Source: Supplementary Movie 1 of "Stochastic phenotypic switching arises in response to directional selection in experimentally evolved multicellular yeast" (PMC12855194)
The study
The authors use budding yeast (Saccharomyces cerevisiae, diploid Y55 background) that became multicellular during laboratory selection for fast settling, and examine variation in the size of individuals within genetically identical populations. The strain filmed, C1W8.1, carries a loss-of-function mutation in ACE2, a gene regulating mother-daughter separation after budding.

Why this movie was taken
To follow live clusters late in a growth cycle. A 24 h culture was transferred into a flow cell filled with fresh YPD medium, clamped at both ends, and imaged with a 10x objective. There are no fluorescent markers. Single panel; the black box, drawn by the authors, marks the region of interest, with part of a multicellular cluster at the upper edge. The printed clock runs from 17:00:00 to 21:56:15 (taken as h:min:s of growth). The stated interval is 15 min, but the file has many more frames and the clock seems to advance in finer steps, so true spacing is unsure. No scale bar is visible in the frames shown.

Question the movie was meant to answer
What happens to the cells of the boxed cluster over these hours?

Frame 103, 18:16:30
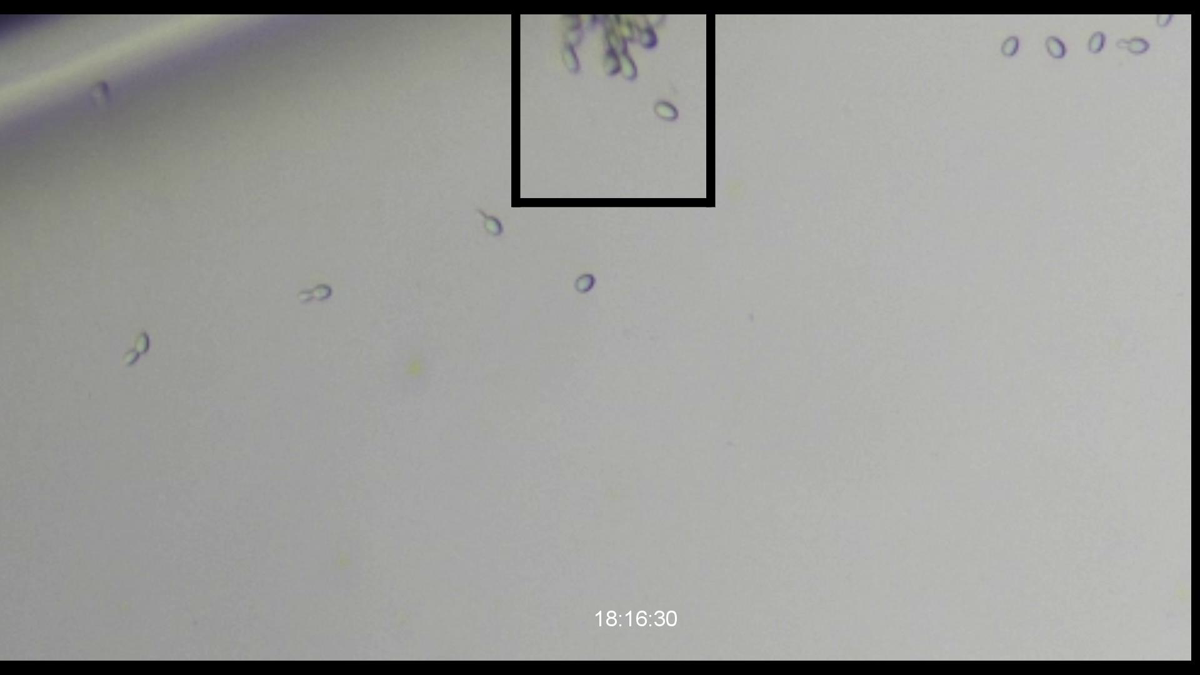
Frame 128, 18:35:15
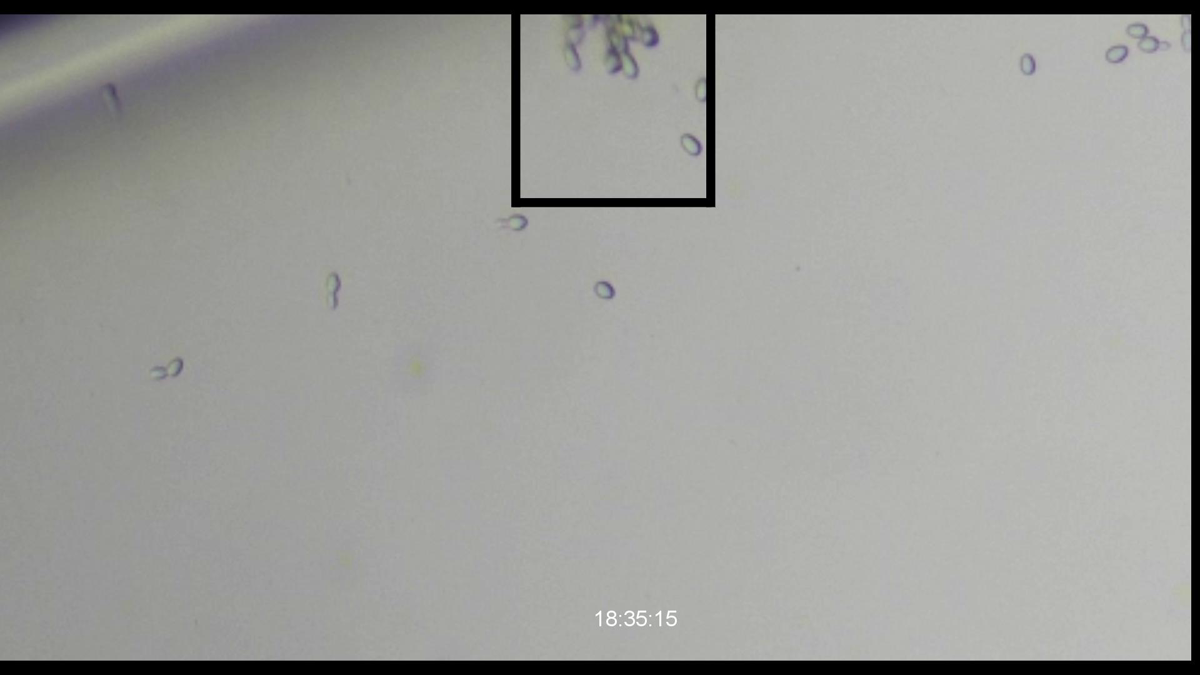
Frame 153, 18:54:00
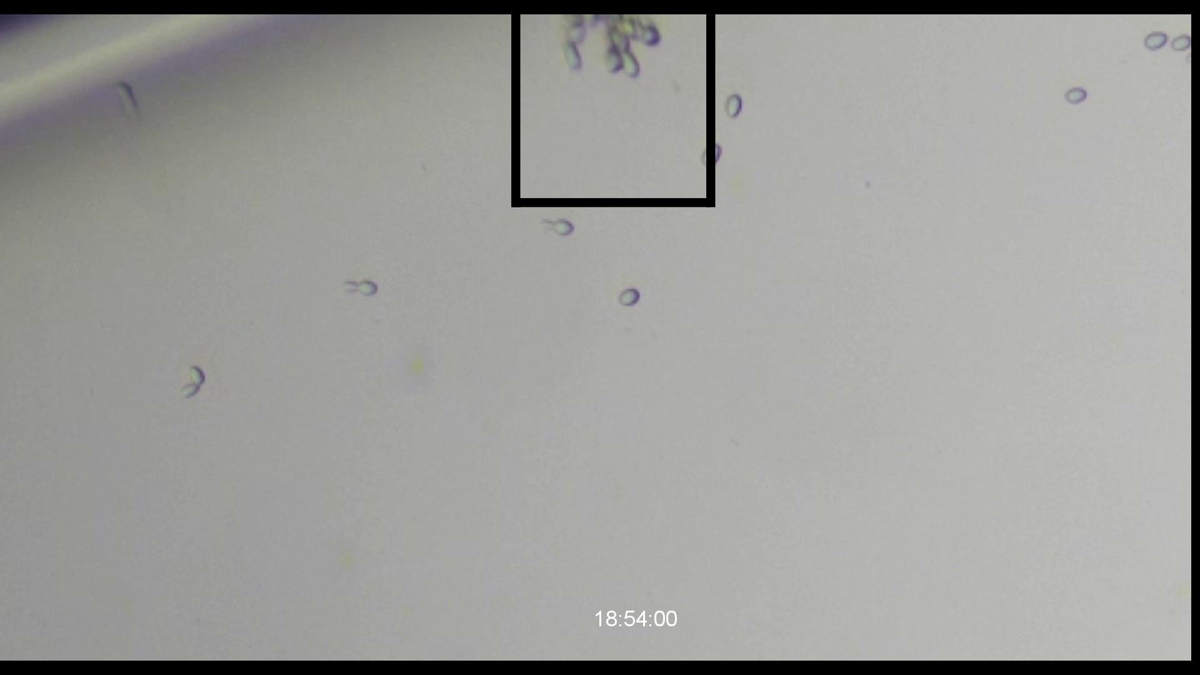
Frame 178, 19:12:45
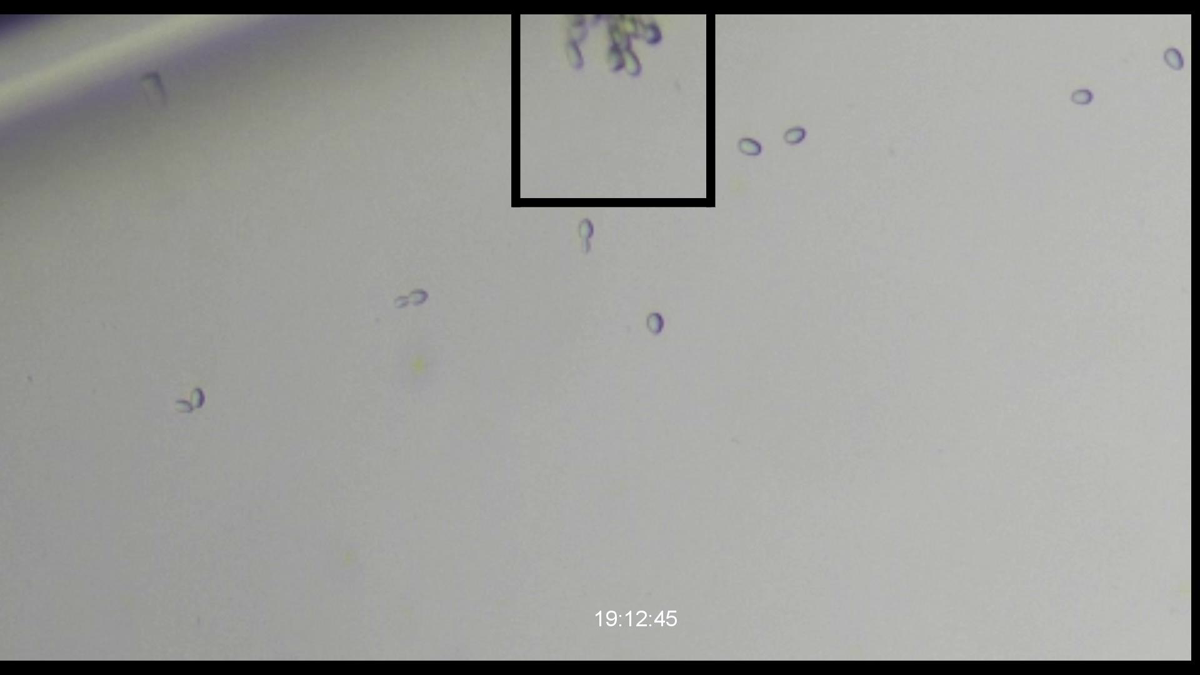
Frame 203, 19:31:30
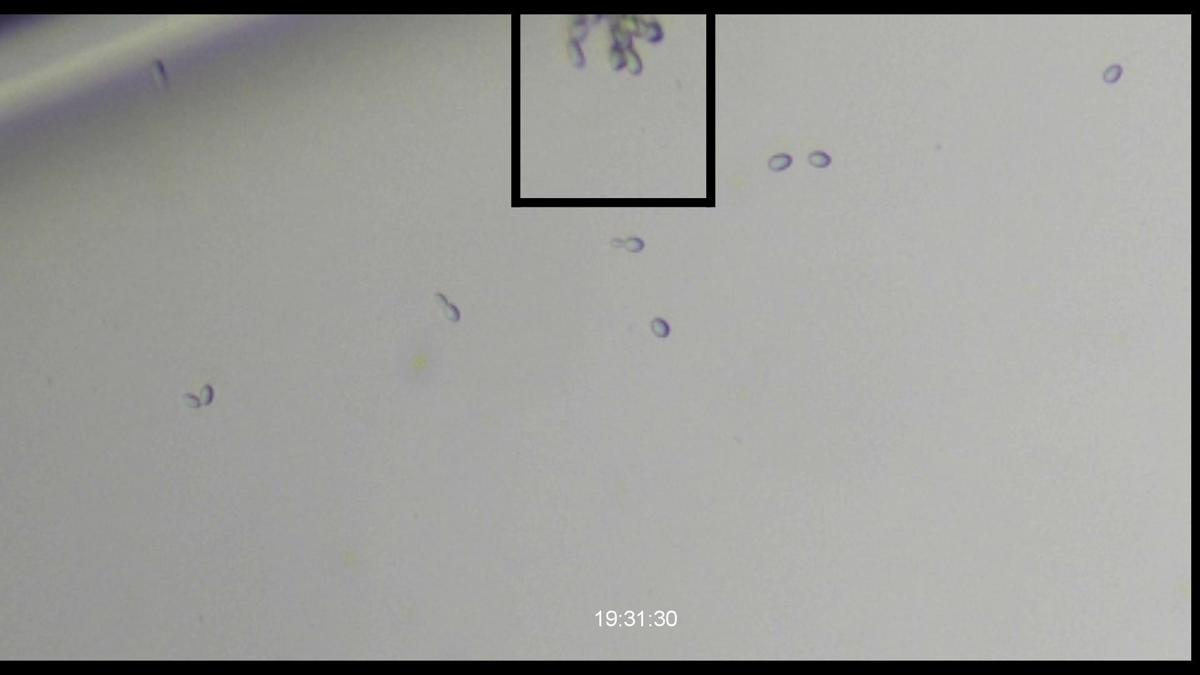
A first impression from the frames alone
An ace2 cluster sheds single end cells, one at a time, from two neighbouring chains. Seen: the end cell of the longest chain is attached through 18:13:30. By 18:16:30 it lies free, and its neighbour is the new tip. By 19:50:15 the rounded end cell of the neighbouring short chain is missing, and one free cell lies just beyond. Both free cells then drift out of the box. Established: without Ace2 the septum is not digested, and snowflake clusters are usually described as breaking at crowded internal links into multicellular pieces. Loss of the last link gives the smallest possible propagule, a bottleneck of one cell, and the parent loses almost nothing. Inference: terminal septa can fail late in the culture, by residual hydrolase activity, wall ageing, cell death or drag. The breaks fell between images, so the match of the missing cell to the free cell is the simplest reading, not a tracked event.

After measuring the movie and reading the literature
Yeast cluster drops single cells from branch tips
In one multicellular yeast cluster, two neighbouring branch tips each lose one cell, five exposures apart, and the authors chose this movie to show exactly that and coloured the same two cells in their Figure 3B.

Two tests that would settle identity and cause cannot be run: the breaks fell between exposures, and no septum or viability stain was used. What can be checked supports the observation, and the authors already report it.

In yeast without working Ace2, daughters stay joined to mothers and grow into branched clusters. In the one cluster boxed here, two neighbouring branches each lose their end cell. The 397 frames hold 16 exposures, each repeated about 25 times while the clock keeps counting, so the first reader's three-minute window is false precision; the gap is nominally 15 minutes. In 2 of 15 steps a cell-sized patch leaves a tip and a free cell appears just beyond. In the other 13 no tip is lost. The first cell sits end-to-end with its neighbour in four exposures, then is gone at frame 103. The second goes at frame 228, with neighbouring tips unmoved. Attached and free first cells measure 27.1 by 19.0 and 28.8 by 20.4 pixels.

Some measurements weaken the case. Loose cells are all about this size, so size does not prove identity. A third free cell appears beside the cluster in the same step as the first loss, so unmatched cells do enter the box. Focus worsens through the movie. But neither tip returns, and their neighbours do not turn. Separate release of each is by far the simplest reading, somewhat less secure for the second cell, which overlaps its neighbours.

The other movies do not repeat it: 0 of 2 show a resolved tip loss. In the knockout movie a blurred body comes clear of the cluster by frame 3872, yet the tips in focus all remain. In the third movie loose bodies could not be assigned.

The paper's Figure 3B shows the same two cells, attached and then free, in yellow and orange. Its movie description names both releases, and its model has large clusters yielding small ones late in culture. Theory already says randomly cut links in such a tree are likely peripheral (PMC4168977), and that every propagule passes a one-cell bottleneck (PMC4309424).

The proposed causes, residual hydrolase, wall ageing, death or drag, are untested. More small clusters in static culture argues against shaking shear as the main cause, but not against drag in the flow cell. Two events in one cluster cannot show a preference for tips. The finding is correct, ordinary for this paper, and already in print.

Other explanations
1. A free cell drifted in while the tip turned out of view. For: a third, unmatched free cell appears beside the cluster in the same step as event 1, and size match is not specific. Against: only the tip patch changes, neighbours do not turn, and neither tip returns by frame 378. About 0.06.
2. The cells only rested on the chain with no septum. For: the septum is not resolved at 10x; event 2's cell overlaps its neighbours. Against (event 1): end-to-end with a narrow neck in four exposures while loose cells were displaced. About 0.03 for event 1, 0.08 for event 2.
3. Splice, held frames or focus change. Frames are held and focus drifts, but both losses persist, and focus residues at 1->28 and 353->378 look different, without a lost cell. Below 0.02.
4. Mechanical breakage versus enzymatic or programmed release: rival causes of the same event; not decidable here.

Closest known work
PMC12855194 (source, opened): same movie, same two cells, same conclusion. Nothing is left as new about the event itself; only the break timing limits, the per-step count and the uncoloured third cell are added here.
PMC4168977 (opened at passages): snowflake tree model. Random cuts are more likely peripheral and can give a one-cell group; cuts weighted by branch size fit observed offspring better. Same: terminal cuts expected; differs: theory, with a dead severed cell.
PMC4309424 (opened at passages): ace2 clusters release multicellular propagules when tension exceeds link strength; every propagule passes a one-cell bottleneck, and the branch may be a single cell. Differs: no filmed single-cell release in the passages read.
PMC9185828 (opened at passages): ACE2 heterozygotes are more unicellular than wild type; counts single cells in ACE2 wild-type and heterozygous strains, not release from ace2 clusters.

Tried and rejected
Fine timing from the clock: rejected, frames are held. First difference image cropped event 1; rerun on the whole box for all 15 steps. Size as an identity test: not specific. Automatic splitting of attached cells failed in most exposures; only isolated or tip cells at 53, 78, 103 and 228 measured. Search for a missing tip in Movie 2: none among visible tips. Movie 3: no assignment possible. Two literature searches for fragmentation gave mostly unrelated papers.

